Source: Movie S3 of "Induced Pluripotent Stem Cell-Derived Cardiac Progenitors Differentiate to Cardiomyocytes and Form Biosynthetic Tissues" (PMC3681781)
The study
The authors make mouse induced pluripotent stem (iPS) cells from embryonic fibroblasts, select cardiac progenitors with puromycin (resistance driven by an Nkx2-5 cardiac enhancer), and test what these cells become in flat culture and in 3D gels. The cells also carry a red fluorescent protein driven by the Myh6 promoter, which marks cardiomyocytes.

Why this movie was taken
It is part of the basic description of the 3D cultures. Progenitors were mixed into a fibrin/Matrigel hydrogel and cast in a PDMS (silicone) mold with tall hexagonal posts, each 800 µm long and 200 µm wide. The cell-laden gel lies between the posts; the paper calls the elliptical openings around them pores. Single grey panel, apparently live brightfield; no red signal can be identified. Movies S3 to S6 share one caption, so the culture day and what sets this clip apart are not known. No clock or scale bar; frame interval and playback speed are not stated. No electrical stimulation is mentioned.

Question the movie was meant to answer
Does the cell-laden gel around the posts change or move during the clip, and if so where, how and with what timing?

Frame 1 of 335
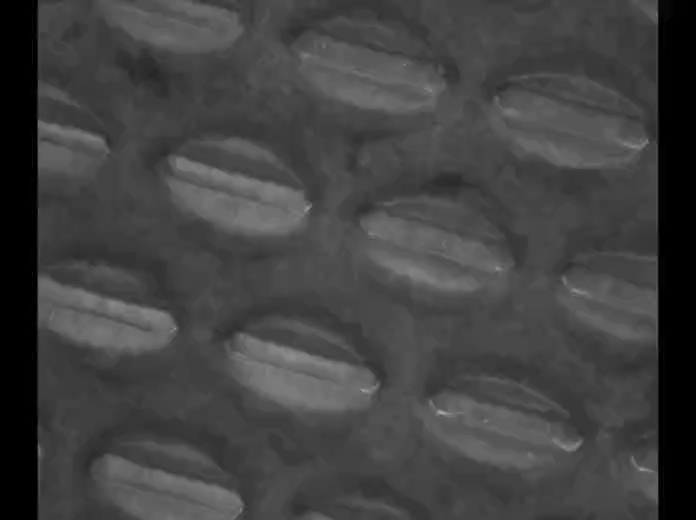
The tissue here is a sheet of cardiac progenitors and their progeny in fibrin and Matrigel, cast as a continuous mesh around silicone posts. In gels like this, cells pull on the fibrin through actomyosin and integrins, compacting the matrix over hours to days; the posts resist, so tension builds along the strands between them. Progenitors that become cardiomyocytes can then beat spontaneously: an action potential lets calcium in, the sarcoplasmic reticulum releases more, and sarcomeres shorten. Gap junctions can spread that excitation from cell to cell, so whole strands may shorten together and tug on the pore edges within a fraction of a second. The clip asks whether this happens, and whether neighbouring regions move in step.

At this moment the gel is an intact, dense network, with bundles running between staggered pores and no obvious tear. It stands away from the long flanks of the posts but comes close to their tips, leaving elliptical openings, which fits a matrix that has compacted and is held under tension at the post ends. Single cells cannot be resolved, and without red signal cardiomyocytes cannot be located. One frame cannot show whether the tissue is relaxed or contracting, so this is only a reference for pore shape.

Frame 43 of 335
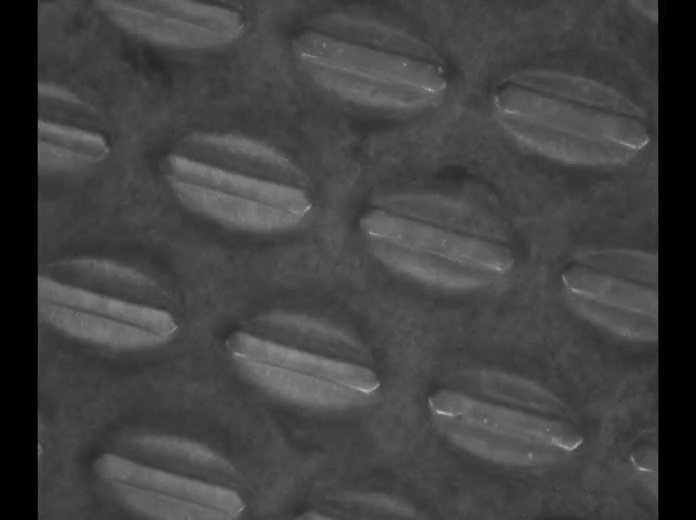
The gel is swinging repeatedly against its posts, probably because cardiomyocytes within it are beating. It reaches one extreme at about frames 8–10, 22–23 and 35–37, and lies near the other in between, for example at 24–26 and 38–39. At the extreme, the gel above the central post has slid obliquely by about an eighth of a post's length, roughly 100 µm if the visible post is 800 µm long. The posts stay put, which argues against stage drift, and the quick return rules out slow compaction. Frame 1 lies toward the extreme. Frame 43 is most of the way back, about a third of the full excursion from the opposite end.

The side opposite the extreme is probably rest, since the gel is found near it more often. Sarcomere shortening somewhere in the mesh would then pull the gel out, with stretched fibrin and cells restoring it on relaxation. The gel also moves partway out between the large excursions, at 16–18, 27–31 and 40–42. Those may be further beats caught early or late, because the picture is renewed only about every 2.7 frames. Regions across the field shift in the same direction, which suggests a mechanically continuous sheet, but one beating region could drag passive neighbours, so coupling isn't shown. Fluid rocking the gel remains possible.

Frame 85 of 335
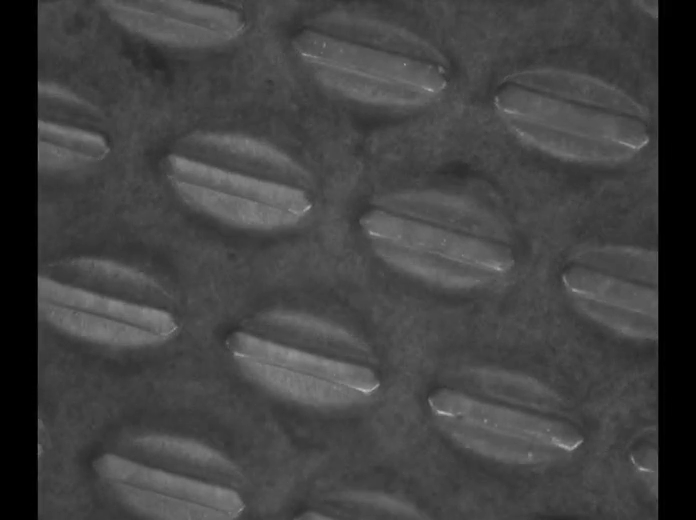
The tissue keeps beating without pause. The gel is well out across the fixed posts at 48–50, 62–64 and 76–77, and again between these at 54–56, 67–69 and 81–83, returning each time. That makes six excursions since frame 43. The in-between ones look larger each time while the main ones look slightly smaller, as expected if a steady beat slides slowly against the times at which pictures were taken. A contraction about every 6.7 frames fits both sets. At 71, 78 and 85 the gel happens to lie close to rest, so these moments aren't a pause.

The pores mostly shift: the gap on one flank widens as the opposite gap narrows. This fits an elastic sheet hauled sideways, probably by cardiomyocytes shortening earlier or more strongly elsewhere in the mesh, rather than equal squeezing around every pore. A regular rhythm of short excursions suits spontaneous pacemaking, in which each action potential triggers calcium release and a brief shortening. An equally regular outside disturbance, such as rocking fluid, is less likely but not excluded.

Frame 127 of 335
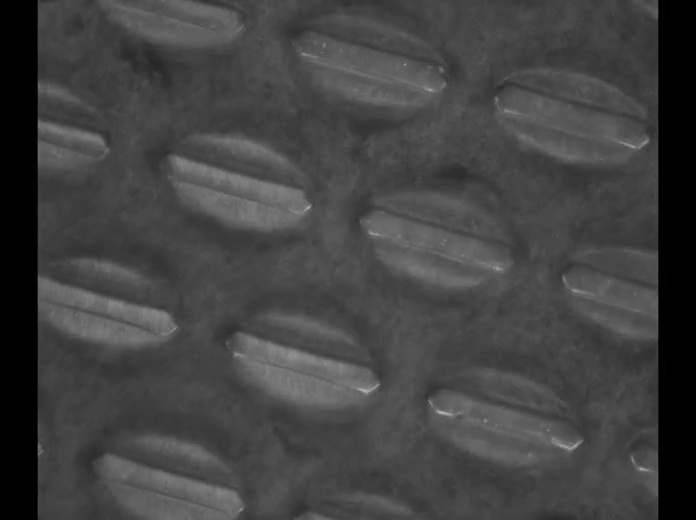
The tissue goes on contracting at the same steady pace, with six more excursions since frame 85 and no quiet stretch. The gel is far across the fixed posts at 89–91, 94–96, 108–110 and 121–123, and partway out at 103–104 and 116–118. Between these it returns to rest, as at 92–93 and 105–107. At both 85 and 127 it is near the resting side. The slight creep of the pore edges between these two frames is therefore a difference in beat phase, with 127 about a third of the way out, and not a gradual drift.

The unequal excursions don't mean unequal beats. The picture is renewed only two or three times per contraction, so some peaks are caught and others are seen on the way out or back. The regular spacing suggests one dominant pacemaker region, or cells entrained to one another, rather than cardiomyocytes pausing or firing independently. Between contractions the mesh comes back to the same place, with no sustained closing of the pores, so there is no sign of compaction on this timescale.

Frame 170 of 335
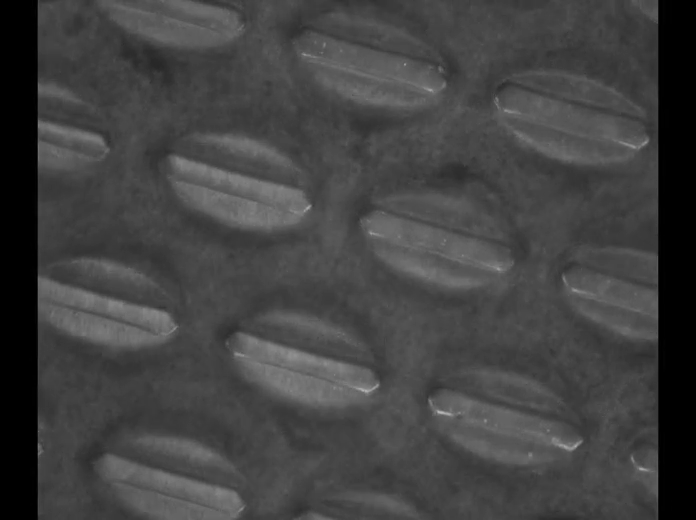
The mesh continues its steady contractions. The gel is fully out at 135–137, 148–150 and 162–164, and partway out at 130–131, 154–156 and 167–169. It recoils between them, reaching rest at 151–153 and 165–166 and coming close to it at 170. The stillness at 138–142 isn't a pause of the tissue: one picture is simply held there, across the time when the next contraction was due, and the beats after it keep their earlier timing.

The full excursions are alike in size and direction, moving the gel above the central post by about an eighth of a post's length, and each return ends within a few micrometres of the same resting place. Cardiomyocytes shortening in the mesh would stretch its fibrin and passive cells, which then recoil as calcium is cleared and cross-bridges detach. Such repeatability means that each recoil is essentially complete before the next beat, with no creep of the gel. The excursions look about 14 frames apart when only the largest are counted, but the partial ones midway are contractions too, so the beat interval is about 6.7 frames. Rhythmic disturbance from outside remains possible, though a fixed rhythm and resting point suit spontaneous beating better.

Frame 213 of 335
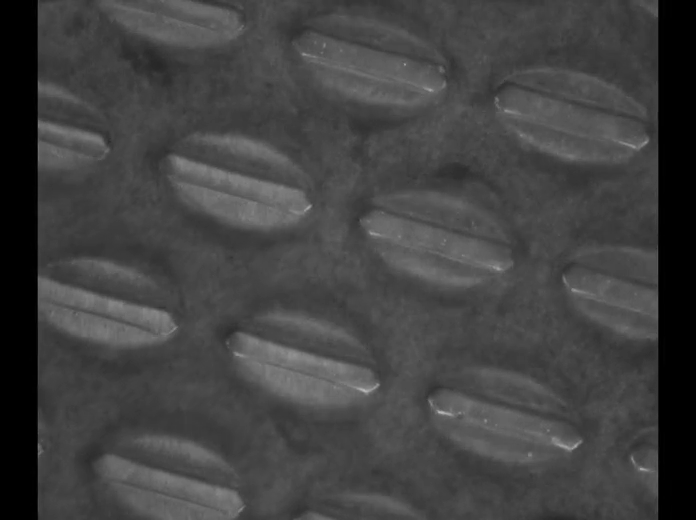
The tissue contracts and recoils through at least five more cycles without settling, probably as cardiomyocytes shorten and the stretched matrix and passive cells pull it back. The gel is out at 176–177, 181–183, 189–191, 194–196 and 202–204. It slides obliquely past the fixed posts, so one flank's gap narrows, the other widens, and the tissue also shifts along the post axis and pulls clear of some tips. A dark patch in the gel above the central post travels with the pore edge, which means the gel itself is moving, not just the outline of the opening.

The gel is back at rest at 178–180, 192–193 and 205–206. From 205 to 209 one picture is held while another contraction was due, so the apparent calm there says nothing about the tissue. By 213 the gel has moved about a quarter of the way out again, much as it was at 170, so neither of those frames is full rest. The repeatable return supports an elastic mesh with a fixed resting position. The excursions keep to one beat about every 6.7 frames, so there is no sign of an uneven rhythm, and a casual disturbance of the fluid becomes a poorer explanation.

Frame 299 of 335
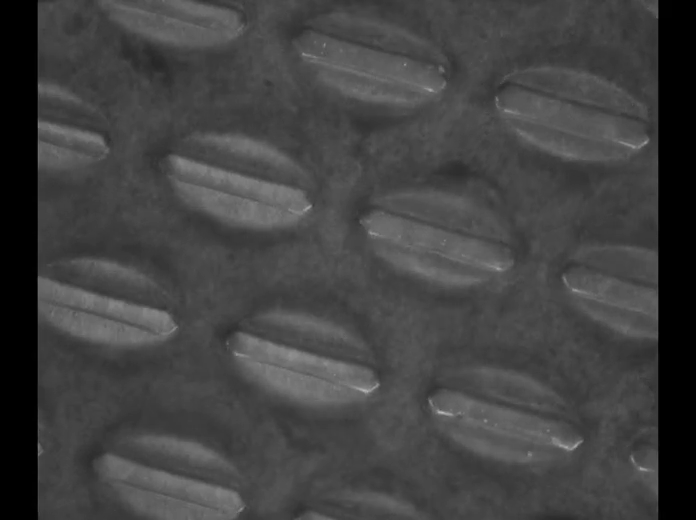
The tissue contracts about thirteen more times between frames 213 and 299, at the same steady interval and with the same reach. The gel is clearly out at 216–217, 221–223, 229–231, 235–236, 248–250, 262–263, 275–276 and 288–290, and is caught at smaller displacements between these, for example at 243–244 and 294–295. It returns to rest after each, as at 218–220, 277–279 and 291–293. At both 213 and 299 the gel is a small way out from rest, which is why these two frames look so alike.

The contractions neither weaken nor shift their end points, so there is no visible fatigue, and the gel hasn't measurably compacted, torn or slipped off its posts. The resting position is probably set by the balance between cell tension and stretched fibrin, with the posts bearing the load. So regular a rhythm suggests that excitation is paced from one region, or shared through coupled cells, since uncoordinated groups would be expected to drift apart in timing. Purely mechanical dragging by one active region could look similar, so electrical coupling is still an inference.

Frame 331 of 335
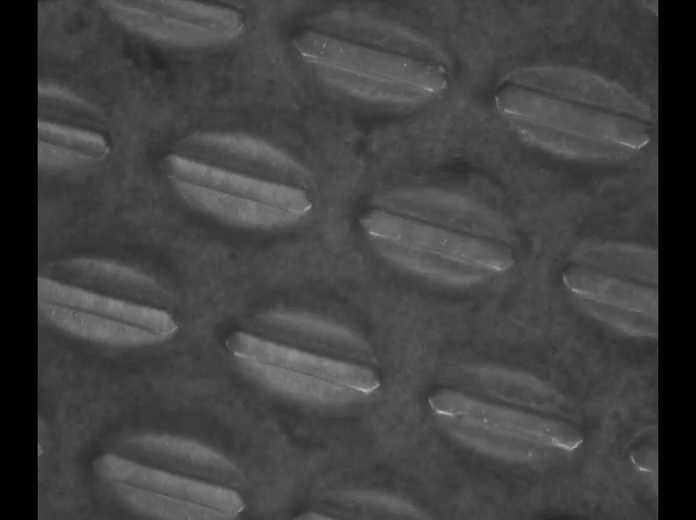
The tissue gives five more contractions in this last stretch, best explained by cardiomyocytes in the mesh shortening together and then relaxing. The gel slides obliquely across the fixed posts at 302–303, 307–309, 315–317, 321–322 and 329–330, narrowing one flank's gap and widening the other, and the dark patch above the central post travels with it. It recoils between these, reaching rest at 304–306, 318–320 and 331. Frames 299, 304 and 310 look similar only because they fall between beats, and one picture is held from 310 to 314.

Each excursion goes out and back within one beat of about 6.7 frames. The gel stays near the resting side longer than at the peak, as expected of brief shortening followed by recoil, with stretched fibrin and passive cells probably driving the return as calcium is cleared and cross-bridges detach. At 331 the tissue sits slightly beyond its frame-299 position because 299 was caught a little way out. The unbroken rhythm with a fixed resting point makes smooth fluid rocking unlikely. Shared movement across pores still doesn't prove electrical coupling.

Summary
The tissue is a porous sheet of cardiac progenitors and their progeny in fibrin and Matrigel, stretched between fixed silicone posts. It behaves like an elastic network that is almost certainly beating. Cardiomyocyte shortening would pull on the shared matrix, and stretched fibrin and passive cells would restore its shape as calcium is cleared and cross-bridges detach.

Frame 1 lies toward the excursion side, so it probably caught a contraction. From then on the gel swings out and back throughout the clip, about once every 6.7 frames, roughly 48 times between frames 8 and 330. Apparent lulls are moments that fall between beats, or pictures held for five frames (138–142 and 205–209, for example). In a full contraction, patches of gel move by about 7 to 13% of a post's length, some 50 to 105 µm if the visible post is 800 µm long. The gel returns to the same place within a few micrometres. It neither tears, compacts nor weakens. Real times are unknown.

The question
Largely answered. The gel moves rhythmically: it slides obliquely across the stationary posts, one flank's gap narrowing as the other widens, and gel texture travels with it. The comparisons 135/140, 148/152 and 315/319 show this well. Timing fits a single constant beat interval across the whole clip, and the gel spends longer near rest than at the peak. All regions move the same way but not at exactly the same moment. The side of the field toward which the gel is pulled leads, and the opposite corner lags by about 0.15 of a beat, roughly one frame, alike in both halves of the clip. This favours spontaneous contraction over compaction, stage drift or fluid rocking. A companion movie of what looks like the same field shows red signal throughout the strands, also moving to and fro, which supports cardiomyocytes as the source. The picture is renewed only about every 2.7 frames, so a faster beat isn't strictly excluded, and one would reverse the order of the lag. Contraction speed in real time and electrical coupling remain unresolved, since no calcium or voltage is visible.

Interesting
First, movement is uneven. It is greatest around the central post and about half as large at the edge toward which the gel is pulled, which is also where the beat comes earliest. An early-shortening region near or beyond that edge could haul later, still relaxed tissue toward itself; stiffness and anchorage could also contribute. Confidence is high for the pattern and low for the cause. Calcium imaging of this field at a higher frame rate would test it.

Second, the rhythm is strikingly regular. This suggests one dominant pacemaker region or cells entrained by coupling. Coupling can't be assumed: in other work, fibrin patches of pure mouse stem-cell-derived cardiomyocytes did not form a functional syncytium without cardiac fibroblasts (PMC5299411). Confidence is high for regularity and moderate for a shared pacemaker. Voltage mapping and gap-junction block would decide.

Third, the gel slides along the posts and pulls clear of some tips, so it seems weakly attached there, with tips limiting movement mainly by contact. Confidence is moderate. Focal adhesion staining, beads in the gel, and blebbistatin, which should stop active shortening, would separate adhesion, elastic recoil and contraction.

